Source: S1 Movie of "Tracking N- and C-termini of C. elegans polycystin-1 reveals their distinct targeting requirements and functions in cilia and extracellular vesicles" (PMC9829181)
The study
The authors put fluorescent tags on LOV-1 (the worm polycystin-1) and image it in living males, to study its processing, transport and function in relation to PKD-2 (polycystin-2). Both are made in male-specific ciliated sensory neurons.

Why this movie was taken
To film both proteins at once in the dendrites of the RnB ray neurons of the male tail. The worms carry LOV-1 tagged at its C-terminus with mScarlet-I (LOV-1::mSC, genome-edited) and an integrated PKD-2::GFP transgene. By the general methods, day 1 adult males are anaesthetised with levamisole and imaged by Airyscan confocal. Top left: PKD-2::GFP (grey). Top right: LOV-1::mSC (grey). Bottom: merge in yellow and magenta; which colour is which protein is not stated. White arrows are drawn by the authors. The first frame is a wider view and the last an enlarged one. The printed clock (min:sec) reads 00:00 in the first frame and 02:29 in the last; it may restart between views. Scale bar 10 µm.

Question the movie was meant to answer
Do the PKD-2::GFP and LOV-1::mSC signals move in the dendrites, and how does any movement in one channel relate to the other?

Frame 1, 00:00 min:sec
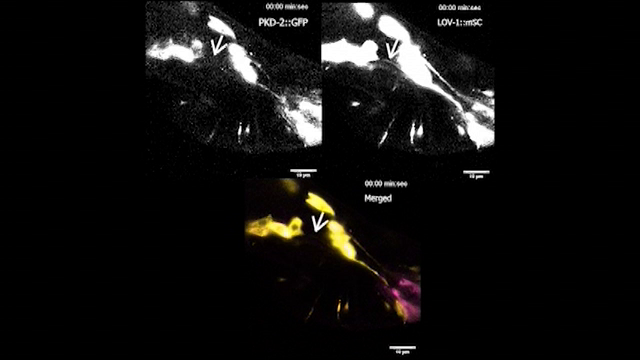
The RnB ray neurons of the male tail are sensory cells that make both polycystins in their cell bodies and use them far away, in cilia at the ray tips, where they contribute to mate sensing. From other work, LOV-1 is a large multi-pass membrane protein and PKD-2 a TRP-family channel. Both are made in the ER, packed into vesicles and carried along dendritic microtubules by motors toward the ciliary base. The C-terminal mScarlet-I follows the membrane-spanning part of LOV-1, even if its extracellular N-terminus is cleaved off. Filming both tags asks whether the two proteins share carriers, moving together, or travel separately.

At this starting point the neurons hold large pools of both proteins in their clustered cell bodies, one showing a dark centre that is probably the nucleus. Thin dendrites leave the clusters; LOV-1 outlines them more continuously, while PKD-2 is fainter and partly punctate. The process at the authors' arrow carries weak LOV-1 and barely detectable PKD-2. Short streaks near the body edge contain both proteins and are probably distal dendrites or cilia in rays. The bright tailward mass, dominated by one channel in the merge, may include cuticle autofluorescence. Shared location does not yet show shared transport.

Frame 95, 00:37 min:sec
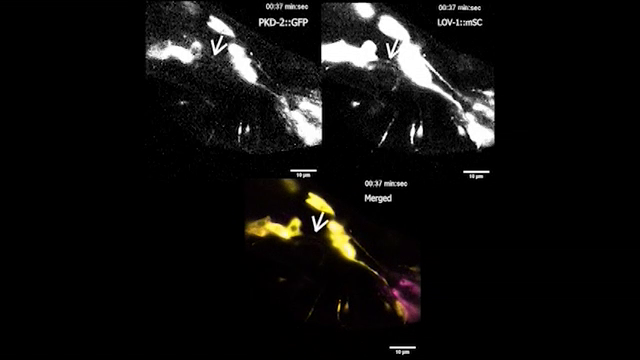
A small carrier holding both polycystins comes into view in the arrowed bundle during these 37 seconds. PKD-2 is faintly visible from about 00:28 as a spot beside the elongated cell-body cluster, and LOV-1 resolves at the same place by 00:32. The pair then creeps toward the other cluster at roughly 0.15 µm/s, along the lower of two thin LOV-1-marked neurites. LOV-1 and PKD-2 keep together, so they probably share one vesicle. Its slowness fits a cargo held back by opposing motors or obstacles; in other worm sensory neurons, dendritic vesicles move at roughly a micrometre per second.

The rest of the system stays in place. Neither protein visibly redistributes between the cell bodies, the dendrites and the short distal streaks, which are therefore probably resident pools in distal dendrites or cilia. Their makeup differs: two hold plenty of both proteins, while a neighbouring one is clear for LOV-1 but faint for PKD-2. Unequal expression, detection or focus could explain this as well as separate delivery.

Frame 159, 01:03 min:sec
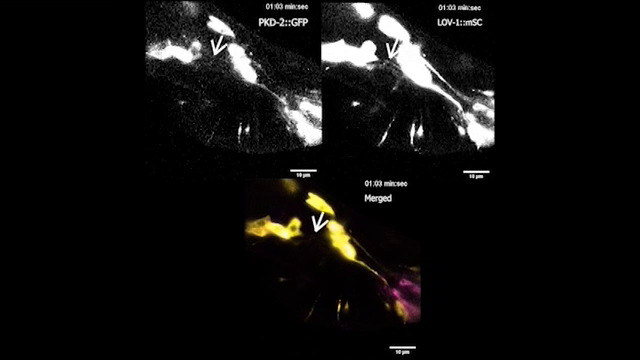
The neurite carries LOV-1 and PKD-2 together between the two cell-body clusters. The paired spot leaves the side of the elongated cluster, covering about 4.5 µm in the twelve seconds after 00:38 and reaching roughly 0.6-0.7 µm/s at 00:43-00:48. It then waits near the rounded end cell of the other cluster for about eight seconds. From about 00:58 it heads back. A directed run, a pause and a reversal are expected of a vesicle pulled by motors on microtubules and not of a drifting tissue, because the cell bodies do not move with it. PKD-2 makes each of these moves with LOV-1, so a shared carrier is the simplest reading.

Which cell body owns this neurite cannot be seen, so neither leg can be called outward or homeward.

The large pools do not visibly change, although the cell bodies are too saturated to show the loss of one carrier. The LOV-1 spot apart from the cell bodies stays put, so it is probably an anchored pool, perhaps at a ciliary base or in a dendrite seen end-on.

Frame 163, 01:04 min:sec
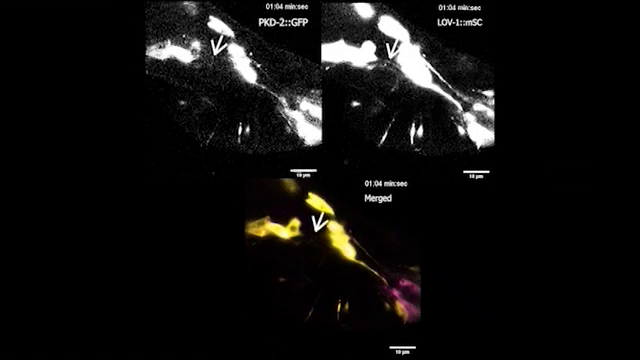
The carrier is partway through its return. The LOV-1 spot just below the authors' arrow has PKD-2 on it, and over this one second it moves only about 0.2-0.3 µm back toward the elongated cluster, too little to notice by eye. The cell-body and distal pools do not change. The merge flashes brighter for a moment through a display change, since neither single channel brightens with it.

That flash helps assign the proteins. The process at the arrow and the cell-body margins take the hue that matches the LOV-1 pattern, so LOV-1 dominates there. The tailward mass is dominated by PKD-2::GFP's channel; green autofluorescence from cuticle could contribute to it, so it need not be channel protein. The neurites themselves show LOV-1 without matching PKD-2, so leakage of LOV-1 signal does not readily explain the PKD-2 in the moving spot.

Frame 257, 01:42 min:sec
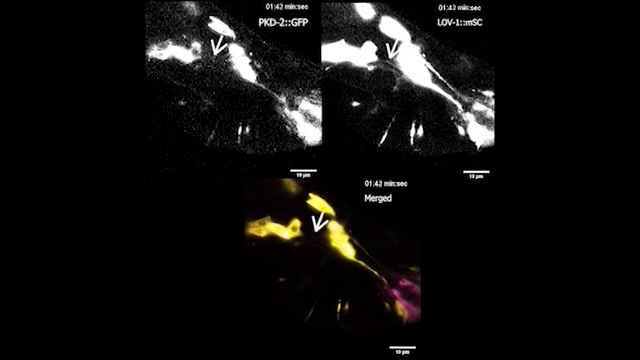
The shared carrier reverses a second time and is lost near the rounded end cell. LOV-1 and PKD-2 finish their return just below the arrow by about 01:07, stay there about five seconds, then set off again from about 01:12 toward the end cell. They cover 1.7 µm at about 0.16 µm/s and stop by 01:22. At about 01:31 the pair drifts to the edge of the end cell and merges into its brightness, so entry into the soma, passage beside it and loss of focus cannot be told apart. Repeated turns by both proteins at once strengthen the case for one vesicle with opposing motors.

The cluster holding that end cell shifts briefly at about 01:27 and again at 01:41, each time recovering in about two seconds. These are probably small tissue movements, and the carrier is displaced with the first.

Beside the elongated cluster, PKD-2 puncta hold their positions along a dendrite that LOV-1 outlines more continuously, so they are probably docked carriers or local membrane pools. The isolated LOV-1 spot has a weak PKD-2 counterpart that stays with it: shared residence, without travel.

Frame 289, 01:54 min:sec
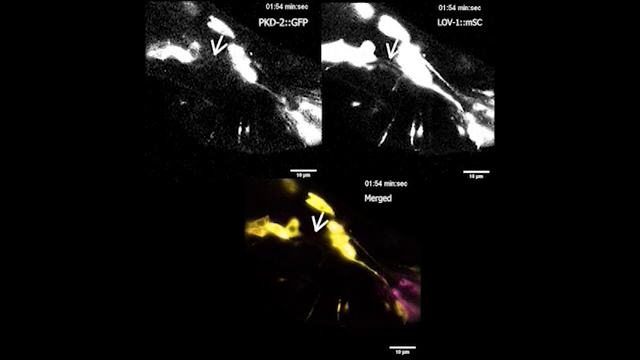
The ray neurons show no new carrier over these 12 seconds, long enough for a vesicle at about a micrometre per second to cross the whole bundle. LOV-1 still marks the arrowed neurites and a short side branch, and nothing travels along them in either channel. The earlier paired carrier has not come back into view. Traffic through this stretch is therefore sparse, or most of it is too dim to detect.

The PKD-2 spots beside the elongated cluster hold their positions throughout, which strengthens the case for docked or paused carriers or local membrane pools. The dendrite leaving the tailward end of that cluster keeps steady PKD-2 and LOV-1, with grain that flickers but does not move, so there is no sign of a delivery along it. The end cell has settled after its last shift, and its nucleus-like dark centre is clear again.

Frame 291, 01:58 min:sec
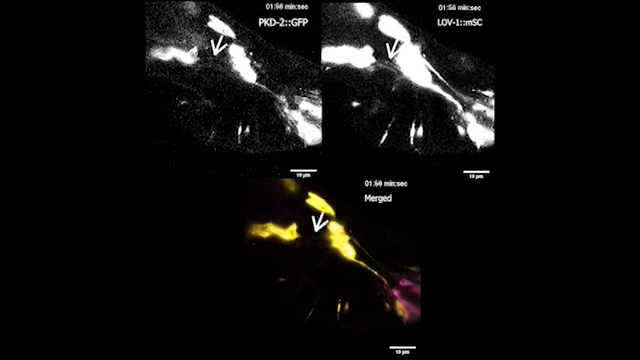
The cell-body cluster beside the arrowed bundle shifts within the tissue, in a step of less than two seconds (the clock now reads about 01:56), while the polycystin pools elsewhere stay put. Its rounded end cell loses the nucleus-like dark centre and bulges out less, in both the PKD-2 and LOV-1 channels. The elongated cluster, the isolated LOV-1 spot and the distal streaks barely change. A local tissue movement or tilt through the focal plane explains this better than proteins filling a nucleus or a cell reshaping so quickly. It is the third such shift, after 01:27 and 01:41, and the even spacing of about 15 seconds suggests a repeating pull on this cluster, perhaps residual muscle activity despite levamisole.

LOV-1 in the arrowed bundle runs as two faint, roughly parallel strands, which are probably neighbouring neurites, and its side branch keeps its brightness. PKD-2 spots beside the elongated cluster remain stationary, and no carrier crosses.

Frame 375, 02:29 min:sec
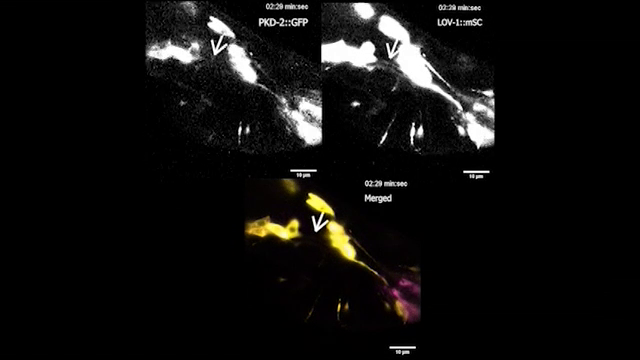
The displaced cell-body cluster returns to its earlier position within about three seconds, then holds steady to 02:29. Its end cell regains the rounded bulge, and the nucleus-like dark centre reappears inside a ring of PKD-2. A quick recovery like this supports a brief tissue twitch or focus change, and argues against proteins entering the nucleus.

The polycystin pools otherwise stay where they were. LOV-1 still marks the arrowed neurites and their side branch. A small LOV-1 spot sits under the cluster where the bundle begins, and the branch's far end is also bright. Neither spot travels, so they are probably local membrane pools or paused carriers, and PKD-2 shows no clear partner for either. The PKD-2 puncta beside the elongated cluster vary in brightness without a path.

No carrier can be followed in this last half minute. The one that crossed earlier in this view, with LOV-1 and PKD-2 together, was therefore an occasional event against large resident pools.

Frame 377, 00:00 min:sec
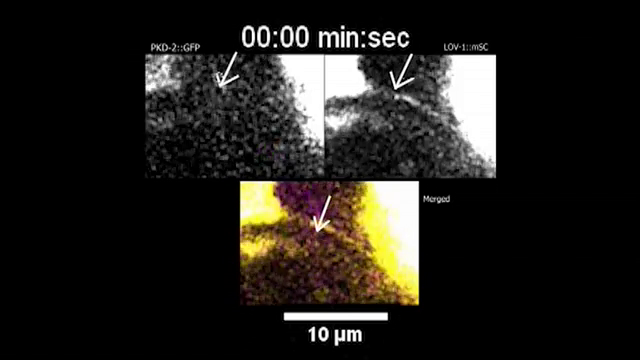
The arrowed neurite carries an uneven load of LOV-1 as it crosses between the ray-neuron cell bodies. A small LOV-1 spot at the arrow leads into a brighter stretch about 2 µm long, then a fainter line running toward the larger cell-body cluster. This could be a carrier, or closely spaced carriers, on a membrane that also holds diffuse LOV-1, but a local membrane pool or a stretch in better focus would look the same.

PKD-2 shows no line or spot there above its noise, so any PKD-2 travelling with LOV-1 is below detection, and separate carriers cannot be inferred. The brightness stretch that reveals the process also saturates the cell bodies.

The clock restarts because this enlargement replays the same recording from its beginning, so it is a closer look at the same neurites and adds no independent events. The crossing measures nearer 8 µm, so a vesicle at about a micrometre per second would take some eight seconds.

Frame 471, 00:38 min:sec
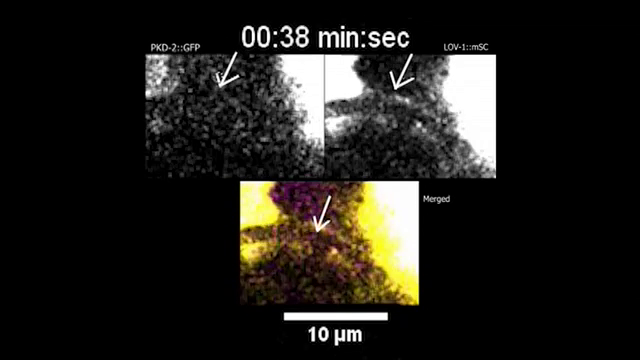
Two neighbouring neurites behave differently here. The arrowed one keeps LOV-1 along the same short stretch for all 38 seconds. That stretch flickers and breaks up from moment to moment but neither advances nor fades overall, so it is probably membrane-resident LOV-1 in a neurite that lies in focus, rather than cargo on the move.

The neurite below it, roughly 1.5-2 µm away, brings in a carrier. A compact LOV-1 spot appears on this fainter strand by about 00:32, near the larger cell-body cluster, and creeps along it at about 0.15 µm/s, covering nearly a micrometre by 00:38. PKD-2 makes a weak spot at the same place, first hinted at from about 00:27 and repeatedly above its surroundings from 00:32. The two proteins therefore probably enter this stretch together, although the carrier's origin is not seen. The side branch and the bundle's continuation beside the cluster are both possible sources.

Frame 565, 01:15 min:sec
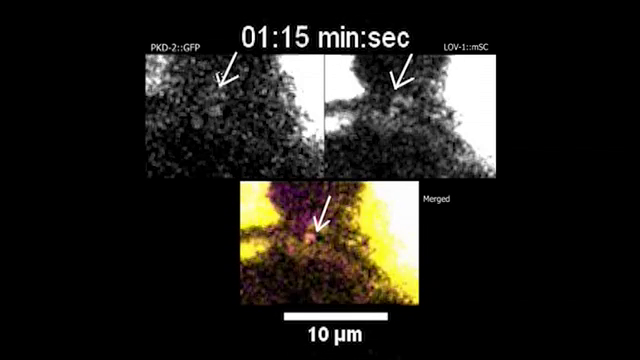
The neurite moves LOV-1 and PKD-2 together, as one carrier that can be followed without a break. From 00:38 the compact spot travels about 4.5 µm away from the larger cell-body cluster, slowly at first and then at 0.6-0.7 µm/s from about 00:43 to 00:48. It stops near the opposite cell body until about 00:58, returns some 2.3 µm at about 0.2 µm/s by 01:07-01:09, pauses again, and from about 01:12 begins a second trip toward the opposite cell. The cell bodies hold their places, so tissue drift does not explain this.

PKD-2 stays with LOV-1 throughout, typically within about 0.15 µm, and turns with it with no detectable delay. Two separate vesicles would be unlikely to match two reversals so closely, so a shared carrier is strongly supported.

Runs, pauses and reversals fit a vesicle with opposing motors, probably kinesin and dynein; purified dynein and a kinesin-3 on the same vesicle produce this pattern without further regulators (PMC10662051). The blurred patch at 01:15 is this carrier under way again, and there is no need to suppose splitting.

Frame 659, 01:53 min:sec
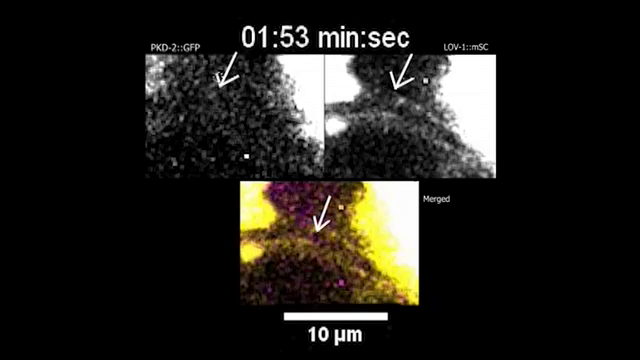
The shared carrier completes its second trip toward the opposite cell body and is then lost. From beside the arrow, LOV-1 and PKD-2 continue together at about 0.2 µm/s until 01:22 and rest close to that cell. PKD-2 remains distinct on the spot until about 01:28, so this is the same paired carrier and not a weaker second case. A brief shift of the tissue at about 01:27 displaces the spot by roughly half a micrometre.

Between 01:29 and 01:31 LOV-1 drifts to the margin of the cell and both signals dim. The carrier may have entered the cell body, passed beside it or left the focal plane; its signal would be hidden in so bright a cell.

From 01:35 the neurites keep only their faint resident LOV-1. The neighbouring bright LOV-1 pool blurs at 01:41 in another brief tissue shift and is compact again by 01:53, but the carrier does not reappear. The square specks at 01:53, each in only one channel, are probably detector noise, not cargo.

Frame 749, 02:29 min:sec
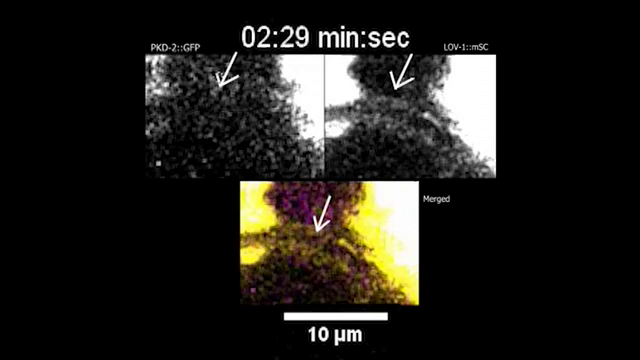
The neurites carry no followable cargo in these last 36 seconds. Their LOV-1 strands brighten, fade and break up in place, and PKD-2 shows only scattered grains, so what remains is mostly resident LOV-1.

Beside the larger cell-body cluster, the last image shows a sharp LOV-1 streak about 2 µm long. It lies along a strand outlined earlier, appears within a single time point, and has no clear counterpart at 02:29 in the wide view of the same recording. A segment of existing neurite caught briefly in focus, or noise, is therefore likelier than an arriving carrier, though a fast, blurred vesicle cannot be excluded. PKD-2 shows no distinct matching streak, and given its weak signal this does not show that LOV-1 travels alone.

The evidence for co-transport is the one carrier followed from about 00:32 to 01:31. The polycystins probably share some carriers, against a larger, largely stationary LOV-1 pool, but one carrier cannot say how often.

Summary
RnB ray neurons make LOV-1 and PKD-2 in their cell bodies. From other work, vesicles carry both along dendritic microtubules to cilia at the ray tips. The wide view and the enlargement show the same recording, so events at the same clock time are the same events. Most of the protein is resident: pools in cell bodies, dendrites and distal streaks stay in place, as do PKD-2 puncta along one dendrite.

One carrier moves against this background. It appears beside the elongated cell-body cluster at about 00:28–00:32, creeps, then runs toward the opposite cell (about 4.5 µm from 00:38 to 00:50, peaking at 0.6–0.7 µm/s). It waits until about 00:58, returns some 2.3 µm by 01:07–01:09, pauses, and from about 01:12 moves toward the opposite cell again. It is lost at that cell's margin near 01:31. PKD-2 accompanies LOV-1 for nearly the whole track. No other carrier can be followed. One cell-body cluster shifts briefly at 01:27, 01:41 and 01:56, probably through tissue twitches.

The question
Yes, for the one carrier that can be followed: both signals move, and they move together. LOV-1 and PKD-2, followed separately, stay typically within about 0.15 µm of each other from 00:33 to 01:28, and make the run, both pauses and both reversals with no detectable delay. This strongly supports a shared vesicle. Leakage of LOV-1 signal into the PKD-2 channel does not readily explain it, because nearby LOV-1-marked neurites show no matching PKD-2. The movement is visible in both views, but these are one observation. A LOV-1 streak at 02:29 appears in a single time point and is not evidence of LOV-1 travelling alone. PKD-2 is too faint to exclude separate transport in dimmer carriers, and one carrier cannot say how often the proteins travel together or whether they bind each other. The neurite's parent cell is not visible, so the runs cannot be assigned as outward or returning.

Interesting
1. The carrier pauses and reverses twice. Opposing motors, probably kinesin and dynein, could cause this; in a purified system the two on one vesicle give runs, pauses and reversals (PMC10662051). Mixed microtubule polarity or obstacles are alternatives. Confidence in the motion is high, in its cause low. Kymographs of many carriers, motor mutants and a microtubule plus-end marker would test it.

2. LOV-1 outlines neurites more continuously than PKD-2, and one distal streak holds clear LOV-1 but faint PKD-2. LOV-1 may have a larger membrane pool, or the ratio may differ between neurons. The pattern is clear, but its cause is uncertain because tag brightness, expression and focus differ. Swapping tags, tagging both at endogenous loci and photobleaching recovery would help.

3. PKD-2 puncta along a dendrite, and an isolated spot holding both proteins, stay put throughout, in contrast to the moving pair. They could be docked carriers, endosomes or a ciliary-base pool. Confidence in their stability is fairly high, in their identity low. Endosome, cilium and transition-zone markers, plus longer imaging or photoconversion, could distinguish these.

